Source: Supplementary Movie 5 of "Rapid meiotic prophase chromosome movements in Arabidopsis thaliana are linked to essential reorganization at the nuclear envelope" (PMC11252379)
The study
The authors film whole, freshly dissected anthers (male organs) by 3D confocal time-lapse and track centromeres in meiocytes (the cells undergoing meiosis) and in somatic cells, across prophase I stages and in mutants.

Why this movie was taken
It is one of four wild-type movies (Movies 3-6), one per stage; this one is pachytene. The stage was determined afterwards by fixing, spreading and DAPI-staining the same anther. Green is GFP-CENH3, marking centromeres in meiotic and somatic cells. Magenta is REC8-RFP, specific to meiocytes and used to locate them; the paper attributes magenta signal at the anther edge, in a comparable view, to background fluorescence from somatic chloroplasts. Single view with both channels overlaid; tracking is said to be shown for three meiocytes and several somatic centromeres. The acquisition lasted 113 s; no clock is printed, and the frame interval and scale bar length are not known here. Frames may be repeated or the sequence replayed.

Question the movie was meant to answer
How do centromeres in meiocytes behave at this stage over about 2 min, compared with those in neighbouring somatic cells?

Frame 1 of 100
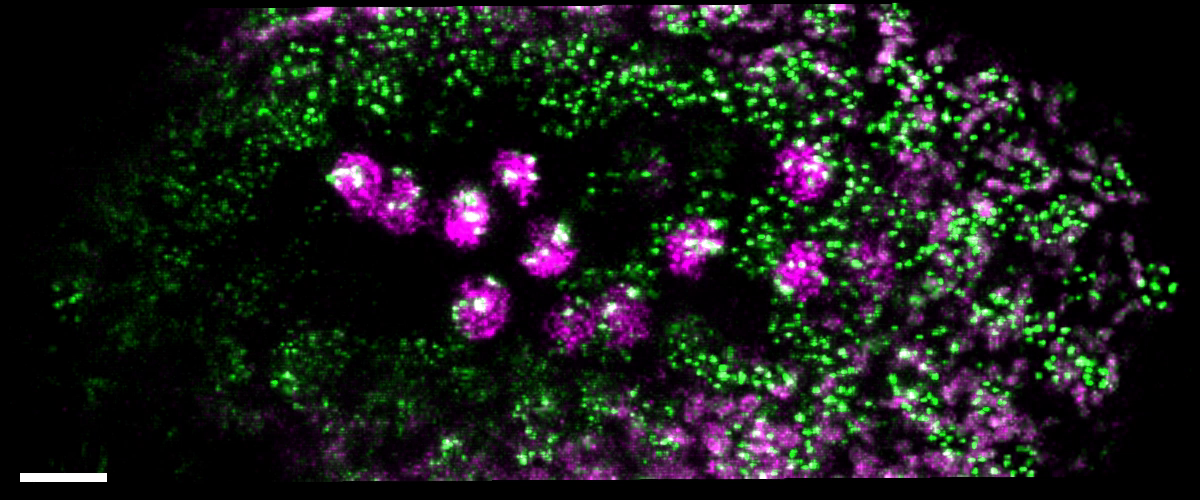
This is a living Arabidopsis anther. Its meiocytes sit in the central locule, wrapped by somatic wall layers that nourish them, probably with the tapetum innermost. About ten nuclei carry REC8-RFP, the meiotic cohesin that holds sister chromatids together along chromosome axes, and this identifies them as meiocytes. The similar signal at the anther edge is probably chloroplast autofluorescence. GFP-CENH3, the centromeric histone, marks centromeres in both cell types.

At pachytene, each pair of homologues is normally synapsed along its length. Arabidopsis has ten chromosomes, so paired centromeres should give at most five signals, or fewer if they associate further. Most meiocyte nuclei fit this, with a few large, bright CENH3 patches, several near the nuclear edge, whereas somatic nuclei show many small, separate dots. The fit is not perfect: the lowest meiocyte of the central group has a line of small dots beside its patches, and the two rightmost meiocytes show many dots. Some homologous centromeres may be resolved separately, or dots of overlying somatic nuclei may be included. Patches could also merge through overlap in depth.

In other species, prophase chromosomes are moved by cytoskeletal forces transmitted through SUN–KASH bridges across the nuclear envelope, generally via telomeres (reviewed in PMC7438012), so centromeres would report that pull indirectly. Somatic centromeres, in nuclei without meiotic chromosome organisation, provide the comparison and a check on whole-anther drift. The experiment asks whether meiocyte centromeres travel more over two minutes; this single frame gives only their starting positions.

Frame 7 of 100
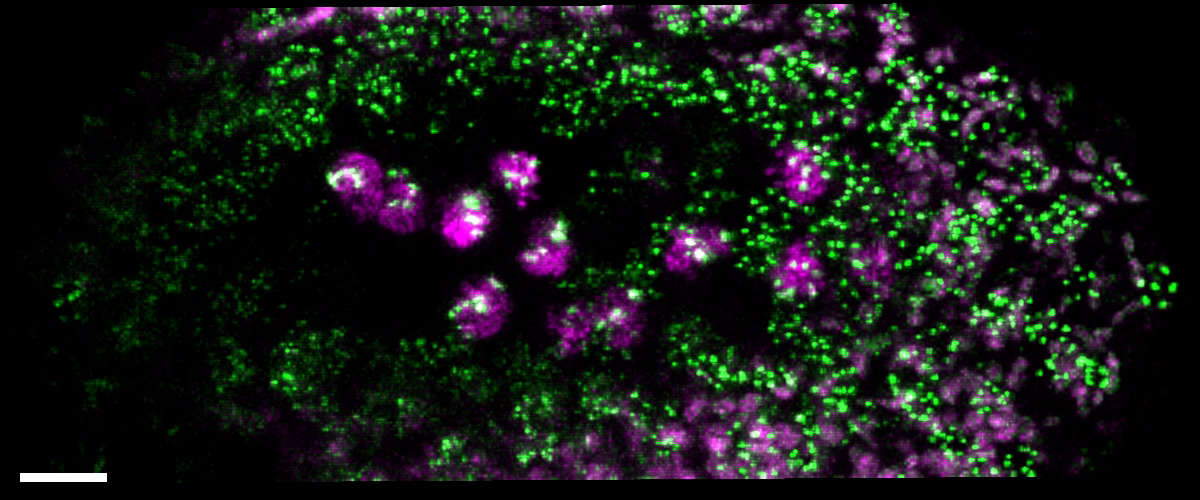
Meiocyte centromeres are already changing their arrangement, while the somatic centromeres around them keep almost the same pattern. The clearest movement is in the meiocyte right of centre. Its right-hand CENH3 patch travels along the nuclear edge by about a quarter of a nuclear diameter, while the nearly level central band tips and begins to divide into an upper and a lower patch. In the meiocyte farthest left, a broad, nearly closed loop of CENH3 opens into a curved band, a smaller change. The lowest meiocyte of the central group and the brightest meiocyte hardly alter, so nuclei in one locule differ from the start.

Because the nuclei and somatic dots hardly shift, anther drift is unlikely to explain it. The unequal shifts within one nucleus also argue against simple whole-nucleus rotation, so these chromosomes are probably moving partly independently, perhaps pulled from their envelope-attached ends. Movement in depth could also reshape patches, and nothing here shows the force itself.

REC8-RFP dims while its nuclear distribution persists. This is more likely photobleaching than cohesin removal, which would not be expected within seconds at pachytene.

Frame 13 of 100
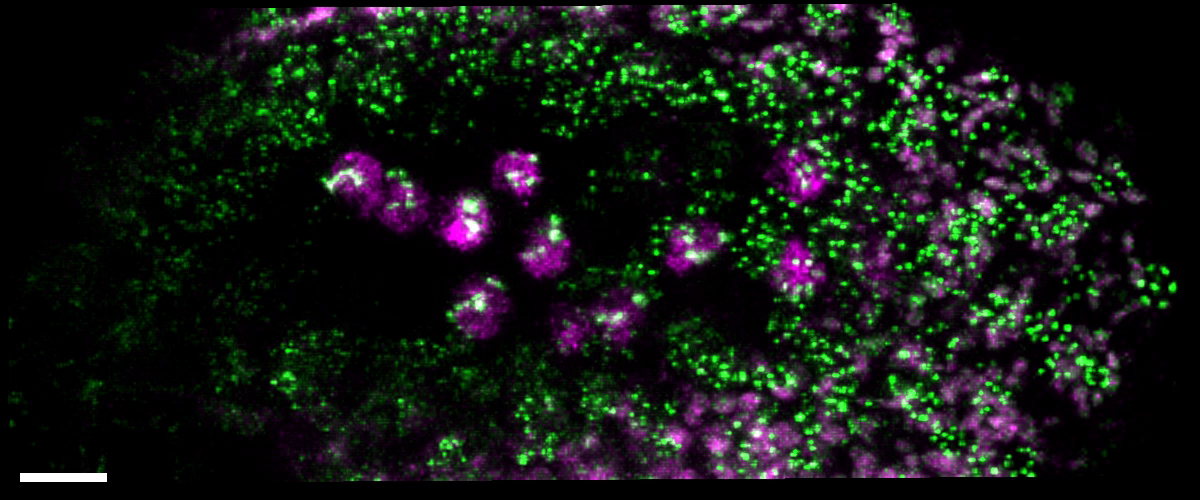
Meiocyte centromeres keep shifting relative to one another, and in different ways within a single nucleus. In the meiocyte at the centre of the locule, one CENH3 mass at the nuclear edge resolves into two patches, while a fainter group across the nucleus stays put. Since homologues should be synapsed now, this is more likely two bivalents' centromeres moving apart than one pair splitting, though a change in depth could also separate them. In the lowest meiocyte, the central cluster stays almost fixed, while the patch at the nuclear edge lengthens and turns more level. In the meiocyte to the right of centre, the inner patches separate: the upper one holds its place while the lower one spreads into a broad band, and the third patch settles at the right edge.

The changes come in two jumps, probably about 7 s apart, because images appear to be repeated, so the pauses between them are not biological.

Neighbouring somatic centromeres largely keep their spacing, again arguing against drift. The uneven movement fits chromosomes being pulled separately, probably through envelope attachments; in plants such movement has been proposed to help pairing and resolve entanglements (PMC7438012).

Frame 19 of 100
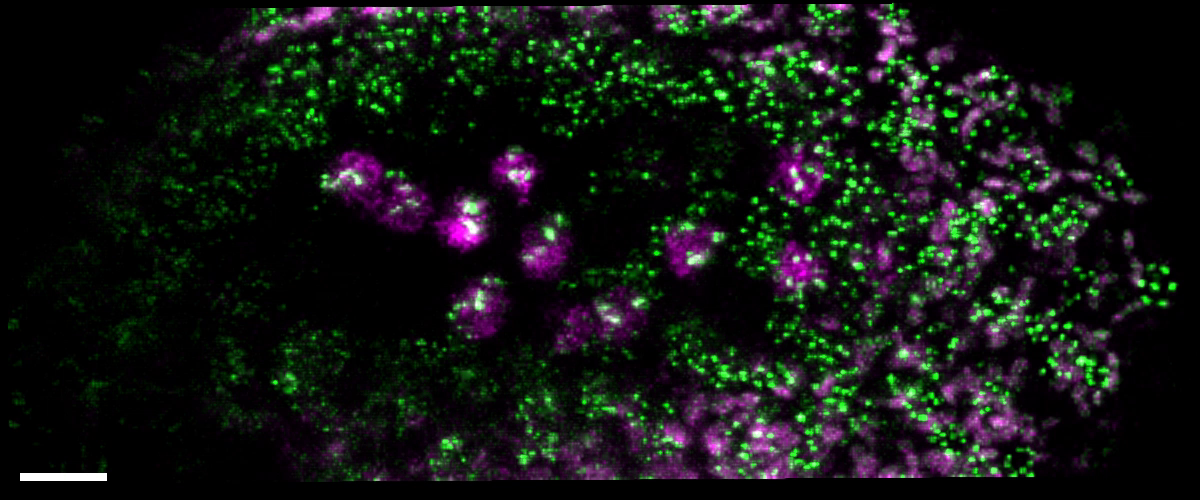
Meiocyte centromeres keep regrouping, and each nucleus does so in its own way. In the meiocyte to the right of centre, the elongated lower CENH3 band shortens into a compact patch, then the upper patch shifts to the nuclear edge, while the patch at the right edge moves about half as far, inward. In the meiocyte below and left of it, the central band resolves into two separate bars as its edge patch holds its place. The far-left meiocyte's arc shortens as its outer end breaks into dots.

Patches that travel by different amounts and in different directions again suggest that bivalents move separately, perhaps because the pull on each chromosome differs or because some centromeres are more constrained. Tilting or movement in depth could also shorten a band.

Motion is not equal everywhere. The lower of the two rightmost meiocytes is among the most active: its clump at the lower edge spreads into separate patches while two inner dots stay close together and tilt. Some of its dots may belong to somatic nuclei overlapping it. The brightest meiocyte, by contrast, keeps its two main patches almost unchanged. The somatic row just below the locule also holds its arrangement.

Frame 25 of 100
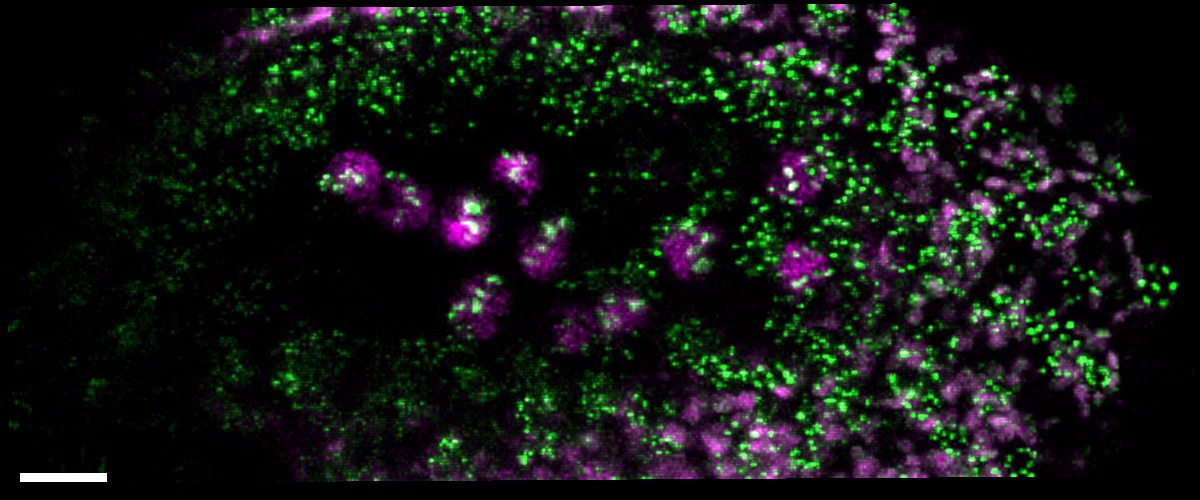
Meiocyte centromeres keep moving, most of all in the lower of the two rightmost meiocytes. There, separate CENH3 patches give way to a curved line along the lower nuclear edge, which then becomes a short oblique bar. This nucleus was already rearranging, so the new step continues its activity, with centromeres now meeting where they had just spread apart.

In the meiocyte to the right of centre, the compact lower patch becomes diffuse, then separates into a rounded patch at the nuclear edge and a thin oblique band. The right-edge patch moves inward to meet that band by about a fifth of a nuclear diameter, while the top patch hardly moves. Bivalents that lay close together may be moving apart, or one centromere region may be stretched under tension. In the right-hand nucleus of the touching pair, the lower bar dims and spreads into several weak spots while the edge patch persists; its centromeres have probably dispersed, although movement in depth could add to this, and bleaching would be expected to dim both. In the lowest meiocyte of the central group, the central rod lengthens and parts into two patches.

The somatic row below the locule still holds its pattern.

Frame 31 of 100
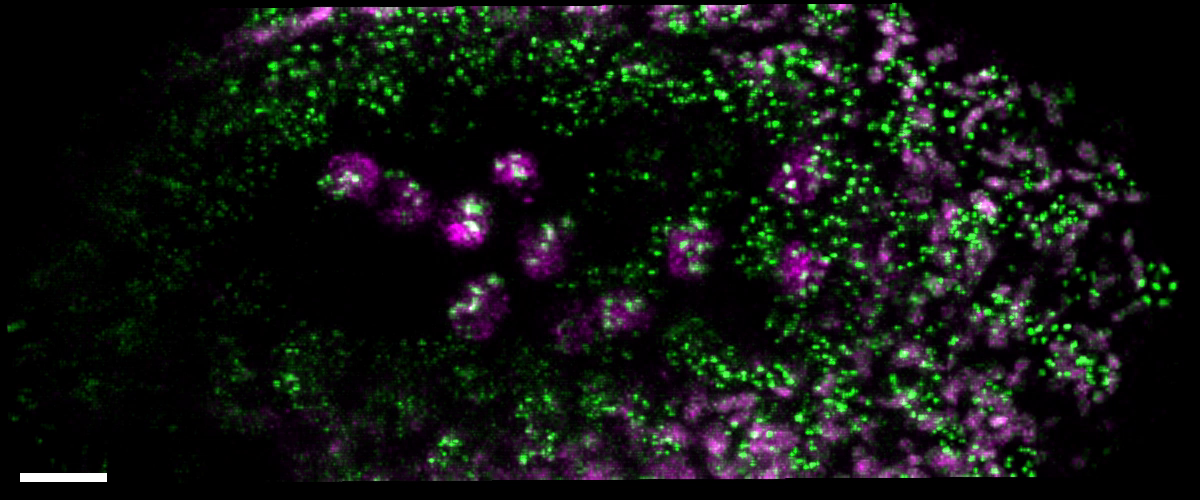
Meiocyte centromeres continue to be rearranged, and the contrast with their surroundings is clear: a row of small CENH3 dots in the somatic tissue just above the central meiocyte keeps its spacing while patches in the nuclei beside it shift.

In the meiocyte to the right of centre, the oblique band at the right edge gives way to several separate patches, one now inside the nucleus. The lower right nucleus of the touching pair below spreads its bands into patches around its periphery, then into smaller spots. By contrast, in the meiocyte left of that pair, scattered patches line up as an oblique chain running toward the edge patch. Centromeres thus come together in one nucleus while separating in others, so a common whole-anther movement is unlikely; each nucleus probably experiences its own forces. Smaller spots may be patches leaving focus rather than separating homologues.

The brightest meiocyte keeps its two main patches with only a slight reshaping of the lower one, so movement remains uneven between cells.

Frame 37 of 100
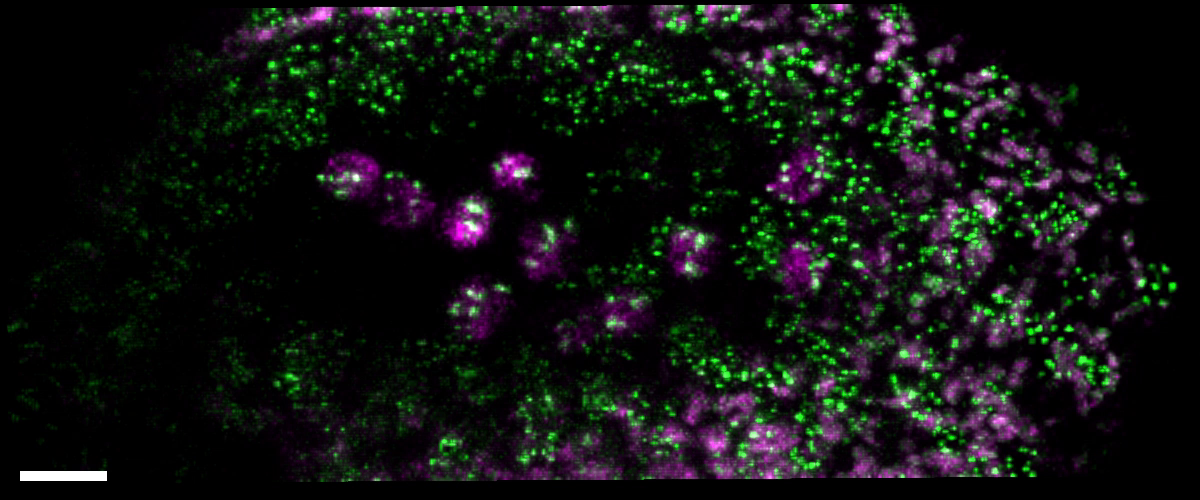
Meiocyte centromeres now gather to one side in one nucleus while a grouping comes apart in another. In the lower of the two rightmost meiocytes, scattered CENH3 spots shift and then collect as a broken band along the right nuclear edge, leaving most of the REC8-marked chromatin without bright centromere signal. In the meiocyte left of the touching pair, the oblique chain formed earlier breaks into separate patches, so that alignment was short-lived, not a stable association.

The meiocyte right of centre brings its upper patches together into a broad mass, while its lower patch moves only slightly. In the right-hand nucleus of the pair, small spots resolve into three groups, two along the upper edge and one opposite them.

Gathering at the edge would fit bivalents being drawn along the envelope, though rotation of that nucleus or movement in depth could contribute. The somatic row below the locule keeps its order and spacing, so tissue drift again cannot account for these changes.

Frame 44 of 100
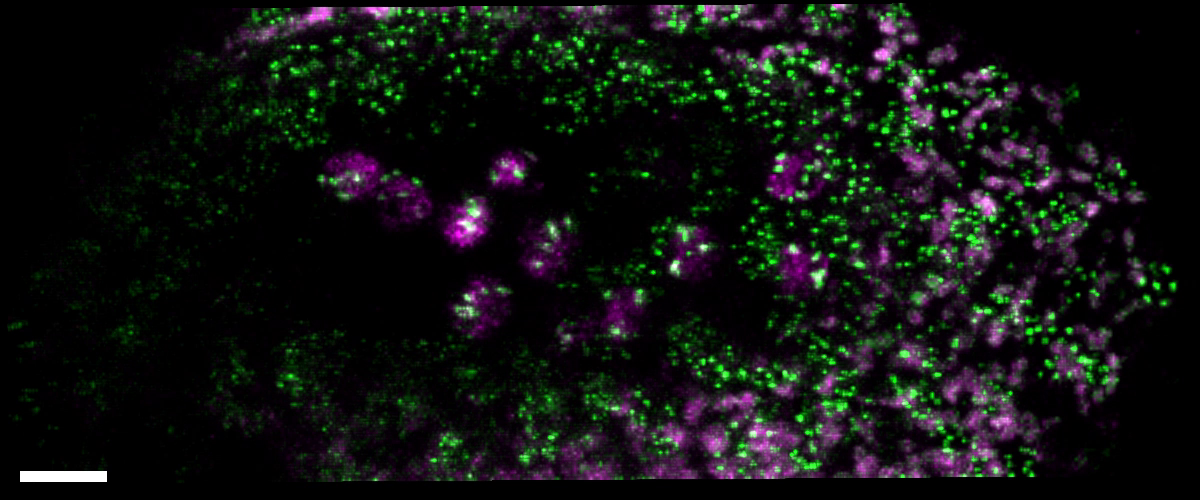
Centromeres that had massed together in the meiocyte right of centre now separate. Its broad upper CENH3 mass first draws out into an oblique band, then resolves into a patch at the upper edge and a compact spot farther inside, while the lower patch brightens and ends at the left nuclear edge. This probably reflects bivalents meeting briefly and then moving on, because one synapsed pair would not be expected to split at pachytene.

In the lower of the two rightmost meiocytes, the gathering at the right edge lasts longer: its broken band shortens into a bright, compact patch, but a separate patch appears at the upper edge. Not all bivalents therefore travel together, which makes simple nuclear rotation a poorer explanation. In the right-hand nucleus of the touching pair, the lower group stays bright and moves outward, away from the upper groups, by about a fifth of a nuclear diameter. In the uppermost meiocyte of the central group, a CENH3 patch and thin REC8-marked strands come to lie apart from the main chromatin across a dark gap, probably the nucleolus.

The somatic row below the locule still keeps its order, so these encounters and separations are particular to the meiocytes.

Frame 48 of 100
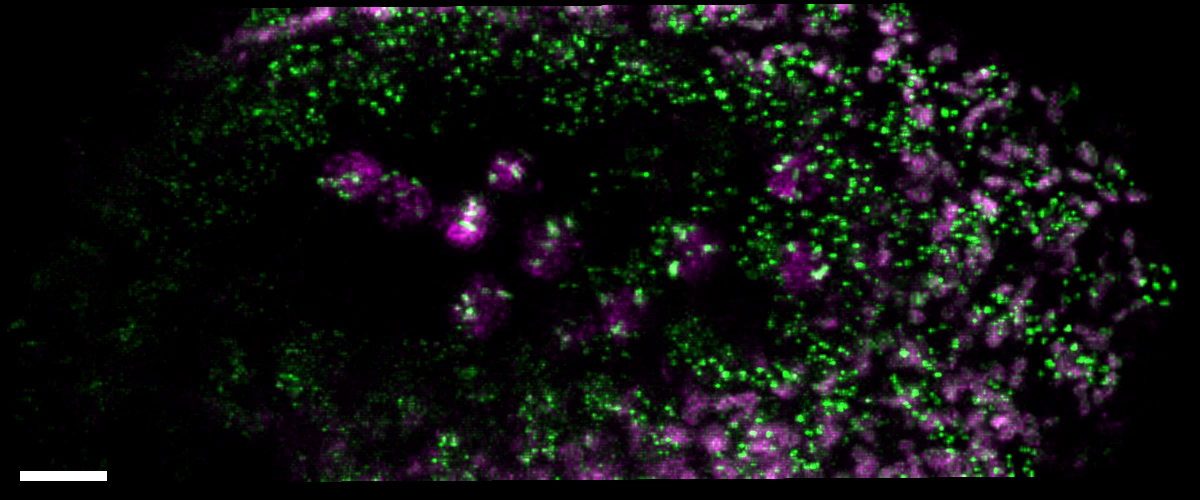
Meiocyte centromeres make one modest new step, and both rightmost meiocytes take part. In the lower one, the bright CENH3 mass at the right edge changes from an upright wedge to an oblique bar but stays on the same side, while the patch at the upper edge shifts only slightly and dims. The grouping gathered earlier therefore persists through reorientation, perhaps as several bivalents' centromeres pivot together, though tilting in depth could give the same shape.

In the upper one, two patches stacked at the upper left edge swing into an oblique pair and an inner spot shifts and becomes elongated, while the spot at the lower edge scarcely moves. This again fits uneven pulling better than whole-nucleus rotation. The REC8-poor region inside this nucleus is probably the nucleolus, which chromosomes must move around.

Somatic dots between these two nuclei largely keep their spacing. The meiocyte right of centre retains its separated upper and lower patches, so movement remains unequal between cells.

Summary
Synapsed bivalents in these pachytene meiocytes are mobile, and GFP-CENH3 reports their centromeres. In other species, including maize, telomere-led forces acting at the nuclear envelope move chromosomes (PMC7438012); here the force is not visible. Frames 1–48 hold 17 distinct images, about 7 s apart if they span the 113 s. Frames 49–99 replay the same period as tracks of centromeres in three meiocytes and a group of somatic cells above the locule.

Meiocytes begin with a few large CENH3 patches, mostly consistent with paired or associated centromeres, although up to seven are tracked in one nucleus. The meiocyte right of centre is restless throughout: patches separate by frame 13, scatter by frame 31, mass together by frame 37 and part again by frame 44. The lower rightmost meiocyte is also active from the start, then gathers centromeres along one edge by frame 37 and keeps a compact mass there at frame 48. The far-left meiocyte's loop opens into a curved band and partly breaks into spots by frame 25. Somatic centromeres largely keep their patterns. Meiocyte REC8 dims while remaining nuclear, probably through bleaching.

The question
Meiocyte centromeres move and regroup within their nuclei, whereas neighbouring somatic centromeres stay nearly in place. In the tracks, seen in projection, the typical step is about 2% of a meiocyte nuclear diameter for somatic centromeres, but about 4, 6 and 8% in the three meiocytes. Several meiocyte centromeres end about half a nuclear diameter from where they began; a somatic one typically ends less than a tenth away. Whole-tissue drift is only about 2–3% of a diameter. In the leptotene movie, the same measure gives meiocyte steps only 1–1.4 times the somatic ones, against 2–4 times here, so the difference is not simply that meiocytes are easier to disturb.

The movie answers clearly that behaviour differs. Unequal shifts within single nuclei argue against simple nuclear rotation alone. True speeds need depth and the scale, and close centromeres can be confused between tracks. Cause and function remain untested.

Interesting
First, neighbouring meiocytes differ: the brightest keeps two main patches through frame 42 and changes little more per step than somatic tissue, while the meiocyte right of centre and the two rightmost rearrange in almost every image. Forces may be set within each cell, even in one locule, or cells may differ slightly in stage. I am fairly sure they differ, less sure why. Longer 3D tracking of many meiocytes, with a nuclear-envelope marker and cytoskeletal inhibitors, would test this.

Second, CENH3 patches become bands and then spots (far-left meiocyte, frames 13–25). Centromeres may be stretched, or several may align briefly; blur from movement during scanning is also plausible. Confidence is low. Faster imaging of a single labelled centromere would distinguish these.

Third, chromatin outlines may change with centromere movement: in the meiocyte right of centre, the REC8 region is elongated at frame 7 (length about 1.7 times width) and nearly round by frame 22 (about 1.15), as its right-edge centromeres move inward. Chromosome pulling might deform the envelope, as reported in maize (PMC7438012), or only the chromatin may retract inside it. Confidence is moderate for the shape, low for the cause. Imaging an envelope marker in 3D, in wild type and SUN-deficient plants, would test it.

